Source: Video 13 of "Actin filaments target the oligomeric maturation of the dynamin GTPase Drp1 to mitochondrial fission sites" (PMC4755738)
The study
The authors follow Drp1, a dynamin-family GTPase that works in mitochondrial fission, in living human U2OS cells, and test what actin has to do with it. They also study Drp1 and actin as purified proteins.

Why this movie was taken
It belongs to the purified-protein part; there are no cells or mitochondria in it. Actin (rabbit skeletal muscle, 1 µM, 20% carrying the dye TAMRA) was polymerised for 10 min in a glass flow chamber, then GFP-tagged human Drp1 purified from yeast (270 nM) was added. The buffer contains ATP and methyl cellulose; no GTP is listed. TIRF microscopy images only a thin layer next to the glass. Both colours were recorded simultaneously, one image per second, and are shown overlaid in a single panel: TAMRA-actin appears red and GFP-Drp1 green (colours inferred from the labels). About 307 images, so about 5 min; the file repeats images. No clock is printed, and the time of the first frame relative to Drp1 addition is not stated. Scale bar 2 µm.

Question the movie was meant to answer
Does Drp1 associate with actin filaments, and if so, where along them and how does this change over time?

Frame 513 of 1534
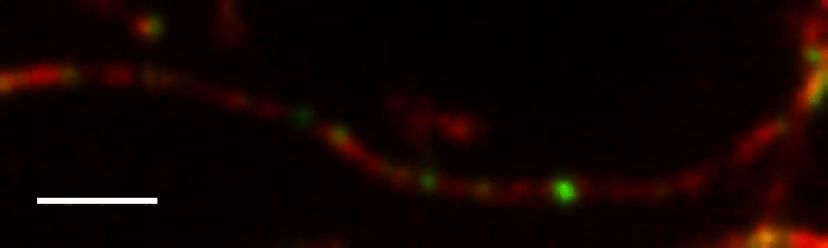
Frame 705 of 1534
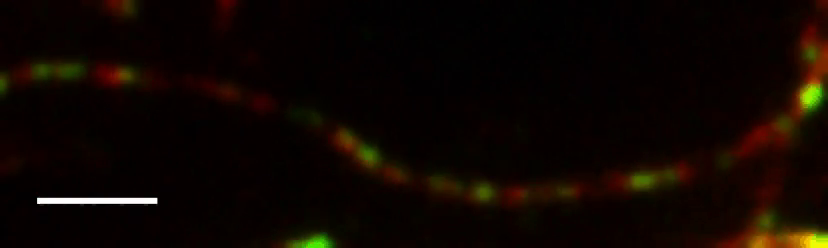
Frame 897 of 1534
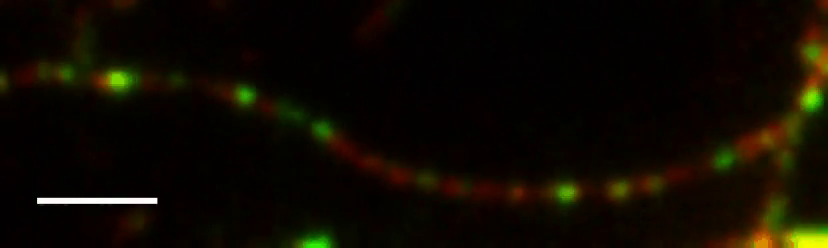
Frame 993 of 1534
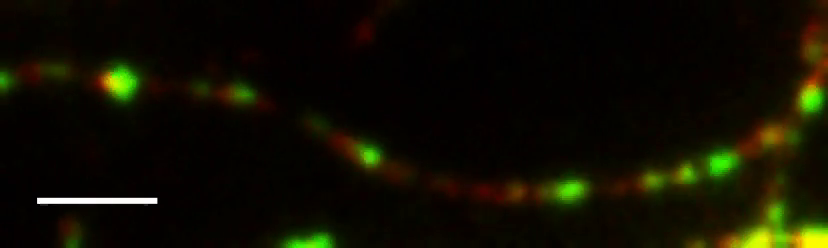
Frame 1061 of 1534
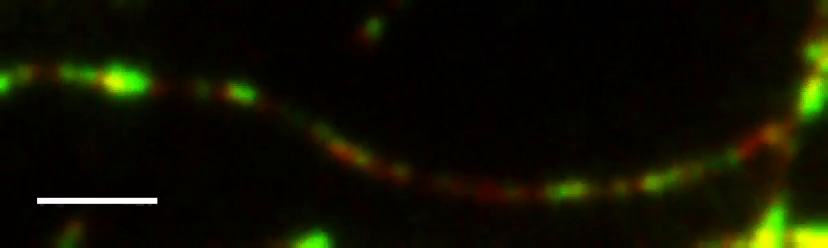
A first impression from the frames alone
Drp1 re-forms at the same addresses after clusters fade. Seen: bright GFP recurs at nearly the same arc positions over a large part of the movie. One mid-filament address is occupied around frames 482-526, 876-897, 993, 1139-1253 and 1353-1373; another nearer the junction recurs around 613, 701, 920, 1095-1221, 1337-1353 and 1445-1533. A third, before the gap, recurs from about 745. Between these times the spots dim, spread or split. Inference: the track may have a memory, such as lattice defects, overlaps, glass contacts or a dim residual Drp1 seed. This is distinct from the far-end cluster, since these addresses show no obvious excess TAMRA.

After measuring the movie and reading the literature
Drp1 clusters persist at spots on actin
On the one actin filament that could be measured, the fission protein Drp1 stayed concentrated for minutes at three nearly fixed spots that brightened and dimmed but did not empty, while other Drp1 clusters wandered along the same filament.

The claim that Drp1 re-forms after its clusters fade fails its own key test: none of the three addresses is ever seen to empty. In the last 212 s, 0 of 3 stayed below half the filament median for 3 s, although the same test finds such runs at three ordinary places. GFP exceeded the flanking filament in at least 98.6% of frames at every address. Between the reader's epochs the mid-filament address stayed above the filament median in 98% of frames and the junction-side one in all. Some fades were focus loss shared with actin; others were local and partial, the longest 9 s, at the site before the gap.

The other half holds, on this one filament. Three of three addresses are unusually persistent: a GFP peak lies within 0.17 µm of each in 83-86% of frames, against 26% for an average position. Shuffled blocks of 40 s reach that level at one place in 0.1% of trials. Allowing clusters that persist 106 s raises this to 17%, though three such places together remain at 1%. One address could therefore be one long-lived cluster; three together are less easily explained so. The pattern stays correlated to 160 s and is lost by 190-200 s.

Alongside these, four hand-followed clusters wander along the filament. Confinement could be measured at two of the three addresses, for half the time each. Early on the mid-filament and junction-side spots move sideways with the actin beside them (r = 0.89, 0.81); later the correlation is weak, when there is little motion to follow. Illumination height is a poor explanation, since stretches with similar TAMRA carry far less GFP. Relative TAMRA rises at two addresses and not at the third; crosstalk could supply part, but hidden overlap is not excluded.

The cause is untested. I put about even odds on a residual Drp1 oligomer; filament overlap, an actin feature or surface contact share the rest. Memory in the track would need washout and refilling.

The paper cites this movie for 'no apparent preference for specific filament regions'. Figure 8D shows puncta without positional analysis; Figure 8-figure supplement 1 and Figure 9 do not bear on position. Videos 14 and 15 are compatible with persistence but too short or saturated to repeat the test. The nearest opened work, Drp1 that diffuses and stalls on mitochondria (PMC13364638), shows the behaviour on membrane. What is left as new is modest: minutes-long Drp1 addresses on bare actin, one filament.

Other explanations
1. Chance recurrence of mobile clusters. For: ~10 peaks per frame on ~14 µm. Against: block nulls up to 70 s (P 0.022 for one, <0.001 for three). <3%.

2. Slow, long-lived clusters that need no special site. For: a null keeping 106 s blocks gives one such maximum with P = 0.17; correlation is gone by 190-200 s; B drifts and dissolves. Against: three together P = 0.01. Not excluded; this is the seed explanation.

3. TIRF height, focus or pixel pattern. For: fixed red stripes, shared focus dips, mean red v mean green r = 0.26. Against: green/red 1.73 (B) and 1.55 (C) v 0.42 (540) and 0.71 (712) at similar red. Explains some dips, not the addresses. ~5%.

4. Glass contact. For: late sideways co-movement is weak (0.34-0.36). Against: early co-movement 0.89 and 0.81 with motion of 3-4 px; occupancy unrelated to lateral fluctuation (-0.06). A has only 0.52-0.54. ~10%.

5. Overlap with a short filament. For: fragments land here, bundling is shown in the paper; relative red rises at A (0.73 to 1.0) and at C (1.27 to 1.55). Against: it does not rise at B (1.59 to 1.54 to 1.39); green-red covariation of 0.12-0.17 could supply much of C's rise, though that slope may itself include shared height changes. Cannot be excluded, least of all at A. ~20%.

6. Lattice memory (defect, nucleotide, labelling). For: stable map. Against: no emptying and refilling to show memory; no correlation with pre-binding TAMRA (-0.08). ~15%.

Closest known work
PMC4755738 (source, opened): same movie; reports no regional preference. New here: a positional measurement on that one filament.
PMC13364638 (opened, passages; nearest in behaviour): Drp1 oligomers diffuse along mitochondria, then stall and accumulate at constricted sites. Same diffuse-and-hold contrast; differs in membrane and cells v bare actin. Capture of a diffusing cluster at a fixed address was not measured here.
PMC4543927 (opened, passages): Lamellipodin oligomers diffuse along single actin filaments by TIRF kymograph; no fixed addresses in passages read.
PMC11506546 (opened, passages): tropomyosin forms multiple clusters on single filaments; different protein, no address-over-time test in passages read.
PMC4386032 (opened, passages): yeast dynamin Vps1 binds and bundles actin; no positions over time.
PMC5071871 (search abstract only): myosin and cofilin cluster on different parts of a filament.
What is left as new: minutes-long Drp1 addresses beside mobile clusters on actin, n = 1 filament.

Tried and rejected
Predictors of occupancy: early TAMRA (-0.08), lateral fluctuation (-0.06), curvature (0.14): none. Removing A, B and C roughly halves the correlation plateau (0.13-0.22 at 40-160 s), so weaker addresses contribute. Longer-block null: weakens the single-address claim (P = 0.17 at 106 s). Confinement failed to be measured at C and for half the time at A. Upper-right filament: long-lived bands near y 55 and 98, unusable because of crop edge and later saturation. One early mobile track gives D about 0.013 µm²/s, an upper estimate because the tracker may switch spots. Brightest pixels reach display saturation in 1-3% of positions late. Values are display units, not molecule numbers. Cannot be run: washout, photobleaching recovery, other filaments in the raw field.

